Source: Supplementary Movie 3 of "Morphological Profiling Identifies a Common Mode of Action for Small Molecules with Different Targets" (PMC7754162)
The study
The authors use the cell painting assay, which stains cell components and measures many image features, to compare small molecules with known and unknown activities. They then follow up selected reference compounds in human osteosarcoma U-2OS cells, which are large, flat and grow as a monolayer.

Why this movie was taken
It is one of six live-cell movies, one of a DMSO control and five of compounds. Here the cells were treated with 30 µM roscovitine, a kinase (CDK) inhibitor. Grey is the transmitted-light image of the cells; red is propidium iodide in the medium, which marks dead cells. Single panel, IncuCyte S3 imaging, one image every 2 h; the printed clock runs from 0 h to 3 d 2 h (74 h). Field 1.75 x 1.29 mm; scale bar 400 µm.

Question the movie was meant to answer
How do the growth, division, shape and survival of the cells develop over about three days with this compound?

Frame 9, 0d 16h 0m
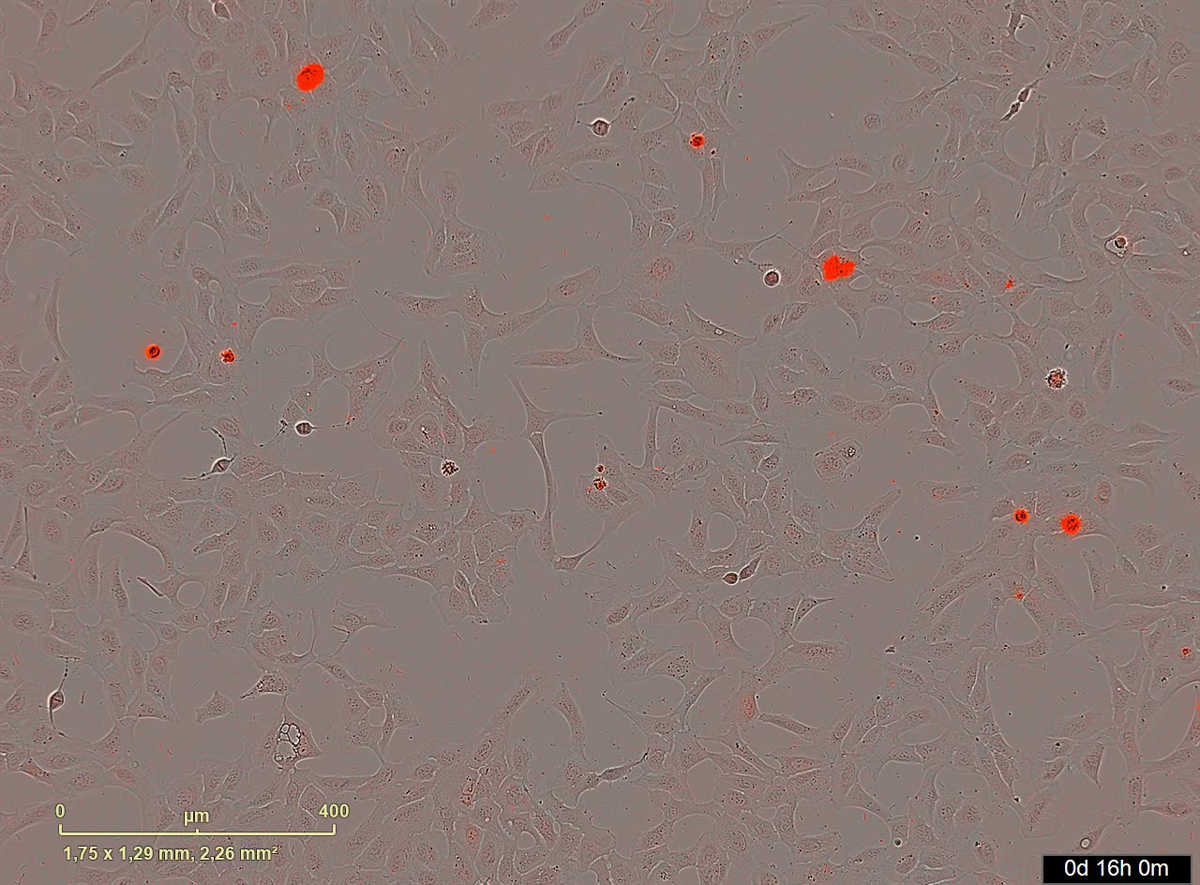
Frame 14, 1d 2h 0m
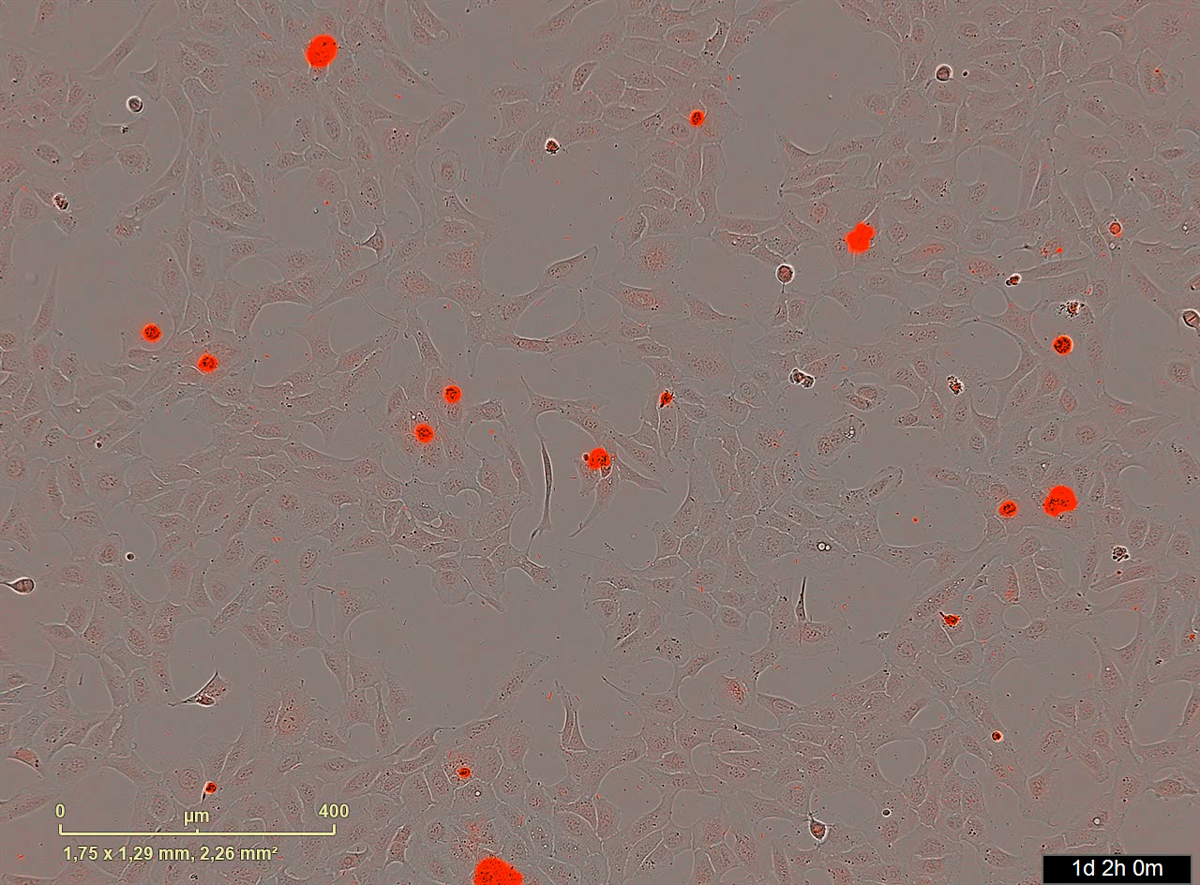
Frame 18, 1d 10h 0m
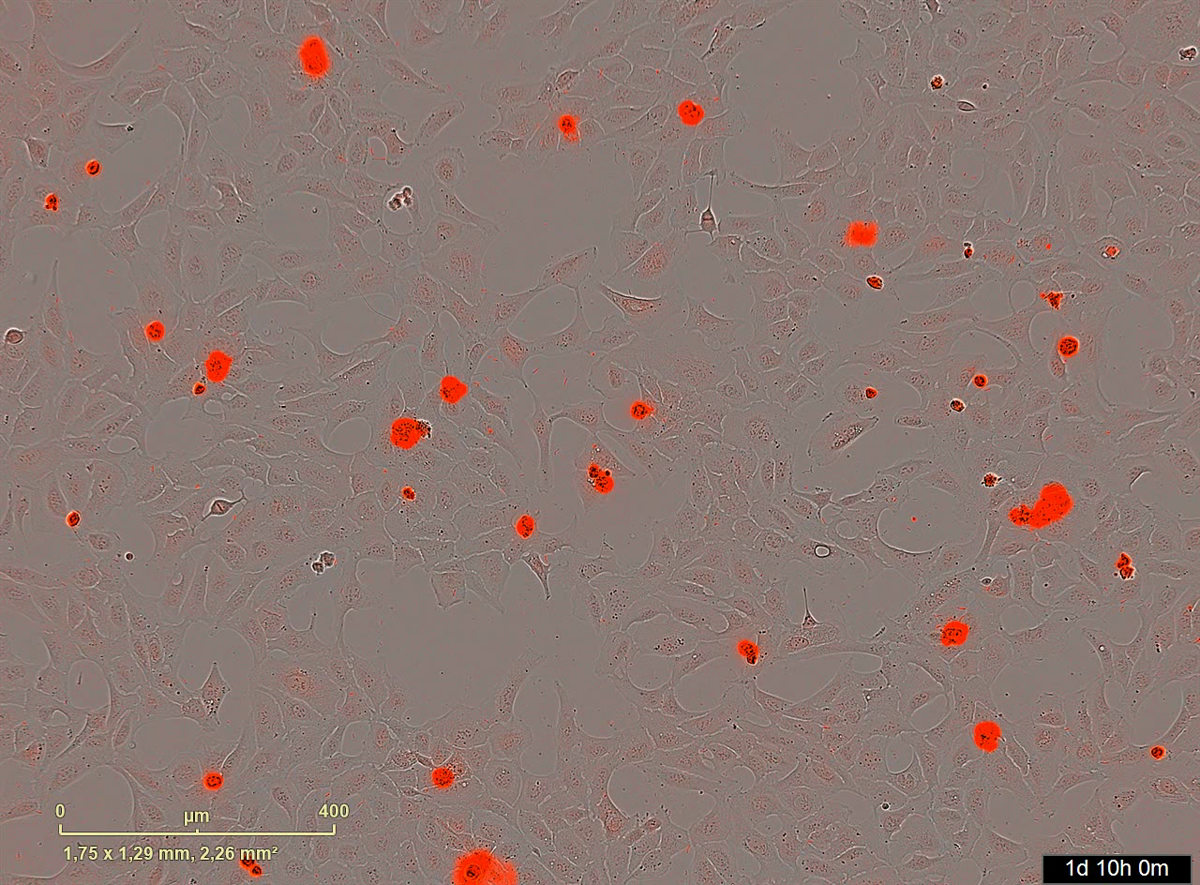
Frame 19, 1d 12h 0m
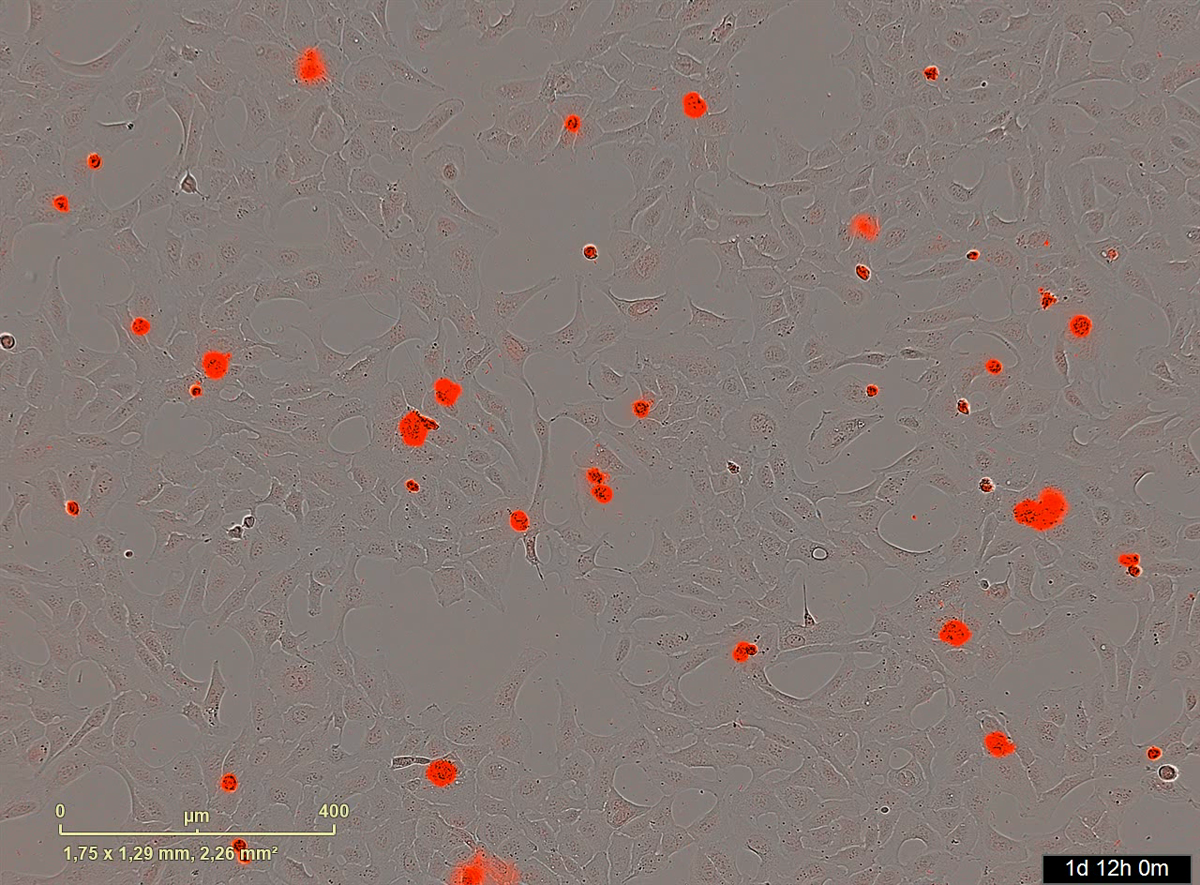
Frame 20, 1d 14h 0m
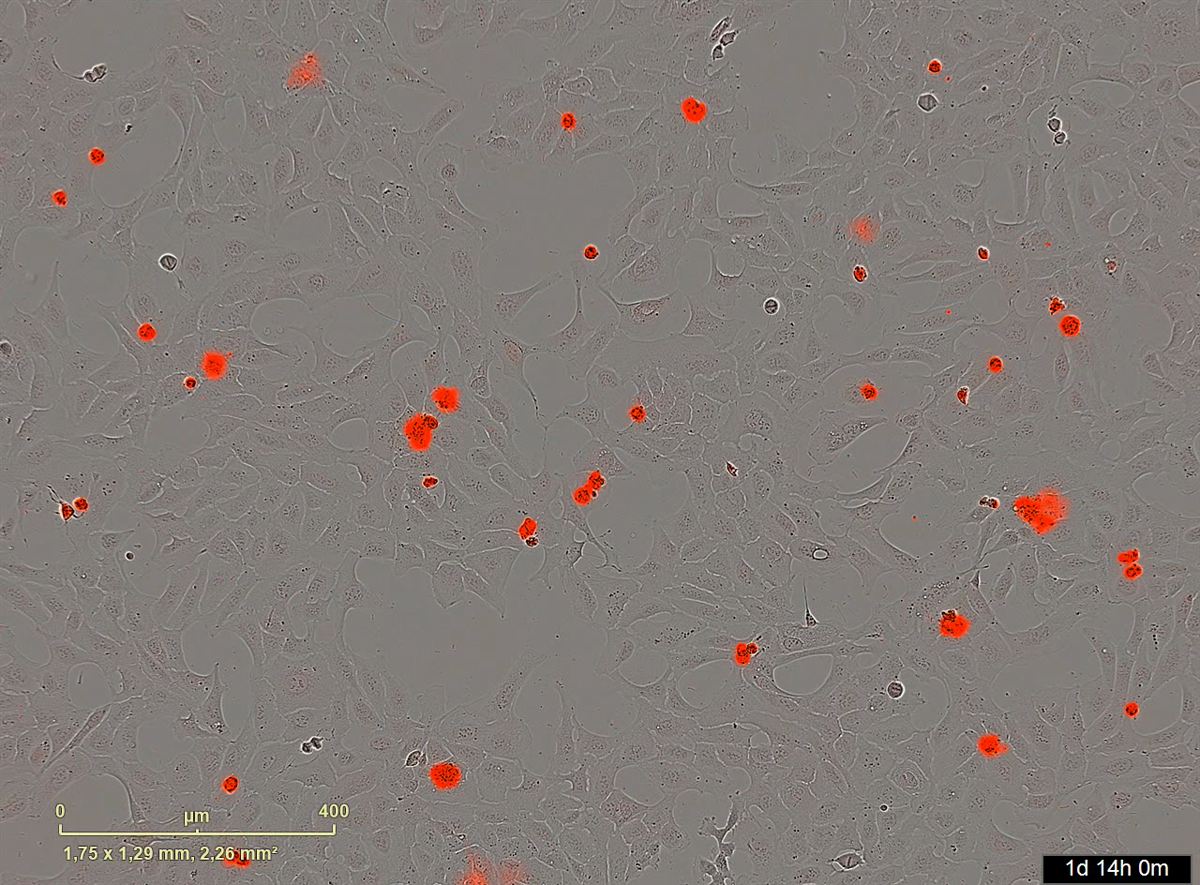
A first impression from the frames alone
Severe vacuolation clears and then returns in probably the same non-dividing cell. Seen: a spread cell swells large vacuoles up to 20 h, loses them by 22 h, and a flat large-nucleus cell remains near the spot. Vacuoles multiply again from about 58-60 h, become large thin-walled chambers by 66-70 h, and are fewer at 74 h, with no propidium iodide. Inference: an oscillating imbalance between membrane uptake and fusion on one side and fission or lysosome reformation on the other, rather than one-way damage. Whether it is one cell over the interval is probable, not proven, and DMSO also contains some vesicle-rich cells.

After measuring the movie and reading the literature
One cell fills with vacuoles, clears, refills
In a movie labelled as cells treated with a kinase inhibitor, one large cell that did not divide filled with fluid-looking bubbles over most of a day, lost nearly all of them within two hours, looked ordinary for more than a day and then filled again, without being seen to die.

Not testable here, and so stated first: which compartment swells, what starts it, how it empties, and whether the drug matters. There is no marker, tracer, washout, replicate field or faster imaging.

What is seen, in one cell of one movie, is real. A large flat cell beside the lower-left gap has small vesicles next to its nucleus in the first hours. They enlarge and seem to merge into chambers filling half the cell by 20 h. Two hours later one small vacuole remains, and none at 24 h. The cell spreads, looks ordinary and keeps its place and its large nucleus until about 54 h. Bright vesicles then appear, many surround that same nucleus at 60 h, and large chambers return at 66-68 h. At 74 h it is contracted, tailed and still vacuolated. Following by eye through every frame makes a swap unlikely, and no stage shift falls on the clearance step. A texture index goes 15, 38, 18.5, then 13-17, then 49. A lumen count agrees for the main steps (474 to 0, later 724 px) but misses visible vacuoles in some frames.

Two corrections to the first reader. A faint red haze, below dead-cell level, peaks at 30 h; dye uptake, autofluorescence and display scaling are all possible. And the end shows fewer but very large chambers, not a second recovery.

The proposed cycle between membrane uptake, fusion and fission is one possibility that nothing here tests; two episodes are not an oscillation. Roscovitine is not implicated: multi-vacuole cells occur in 4 of 5 other movies, DMSO included, and vacuole clusters were detected more often in doxorubicin than here. None of the 5 cells followed elsewhere cleared and refilled, though 2 were lost from view. Trifluridine cells did lose single large vacuoles across the field after about 46 h, so clearance alone is not special.

The source paper's searched text, Figure 5 and supplement passages use these movies for growth, death and division and do not mention vacuoles; its other figures were not opened. Nearest known is PMC10803372, where endolysosomal vacuoles collapse after drug washout. A review records spontaneous, transient and virus-induced two-wave vacuolation. What is left as new is recurrence in one followed cell without known medium exchange: a well-documented single case of a known, reversible behaviour. LAMP1 and dextran imaging in matched DMSO and drug fields would decide its cause.

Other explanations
1) Two different cells. Against: unbroken 2 h following through the quiet period with one distinctive nucleus. For: done by eye only. About 4%.
2) Focus, drift or display artefact. Against: neighbours stay sharp at frames 11-13; no shift at 11-12. About 1%.
3) Roscovitine-specific effect (CDK or off-target lipid kinase). For: growth over the first hours of the movie. Against: one cell only, vesicles already at the earliest frames, similar cells in DMSO. About 15%.
4) Early stage of vacuolar death. For: contracted, refractile form at 70-74 h. Against: full recovery after episode 1; no death-level PI to 74 h. The movie ends too early to decide. About 10%.
5) Fluid pockets between or under cells. Against: chambers lie inside the cell outline around the nucleus at 60-62 h. For: single-plane phase images at 1.46 µm per pixel. About 8%.
6) Route of clearance: exocytosis or rupture instead of fission or shrinkage. For: loss in 2 h or less without visible fragments, and stronger red haze afterwards. Against: haze may be display scaling or autofluorescence. Cannot be separated.
7) A medium or osmotic pulse. Against: neighbours do not vacuolate with it. About 2%.
Items 3-6 overlap with the best reading, so the figures are not meant to add to 100%.

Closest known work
Nearest opened: PMC10803372 (passages). p38 inhibitor or PIKfyve inhibition gives endolysosomal vacuoles; after washout they collapse and most cells are normal within 8 h. Same: lucent vacuoles, full reversibility, survival. Differs: recovery follows drug removal across many cells, with no second round. Left as new: one followed cell clears without known washout and refills (n = 1).
PMC5342458 (opened by passages): review; vacuolation can be spontaneous, transient or irreversible, and SV40 infection gives a transient primary and an irreversible secondary wave. Same: transient form and a two-wave precedent. Differs: infection, not one uninfected cell followed.
PMC11599563 (opened by passages): delayed hypotonic LAMP-1-positive vacuoles, reversible in isotonic medium. Differs: imposed osmotic change.
Search abstracts only, not opened: PMC11581322 (early-wave vacuolation with BK polyomavirus); PMC3118192 and PMC4329815 (macropinosome vacuolation and methuosis). Two searches for roscovitine and vacuoles returned no direct match.

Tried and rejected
Rejected cell swap and stage or focus artefact. Whole-field lumen counts are not usable as vacuolated-cell counts: they rise in every other movie, DMSO included (to 58 objects) and trifluridine (to 74), and probably include gaps and single vacuoles; the roscovitine field has fewer (at most 24). Clusters of three or more lumina: 9 hits here, one of them an unverified other site at frame 1; doxorubicin 16, trifluridine 8, topotecan 6, DMSO 3, deferoxamine 1, so vacuole clusters as such are not enriched with roscovitine. Cells followed elsewhere: DMSO cell 1 stays vacuolated until it leaves the crop; DMSO cell 2 grows and persists to the end; topotecan cell persists to 42 h; trifluridine cell fluctuates to 42 h, then fate unclear; doxorubicin cell keeps vacuoles. In trifluridine, single large vacuoles were common at 26-46 h and mostly gone by 56 h with uneven time steps, without return: clearance itself is not unique to this cell. First detector run gave no output. The previous draft's closest-known field named a paper identifier that no search had returned; it has been removed.

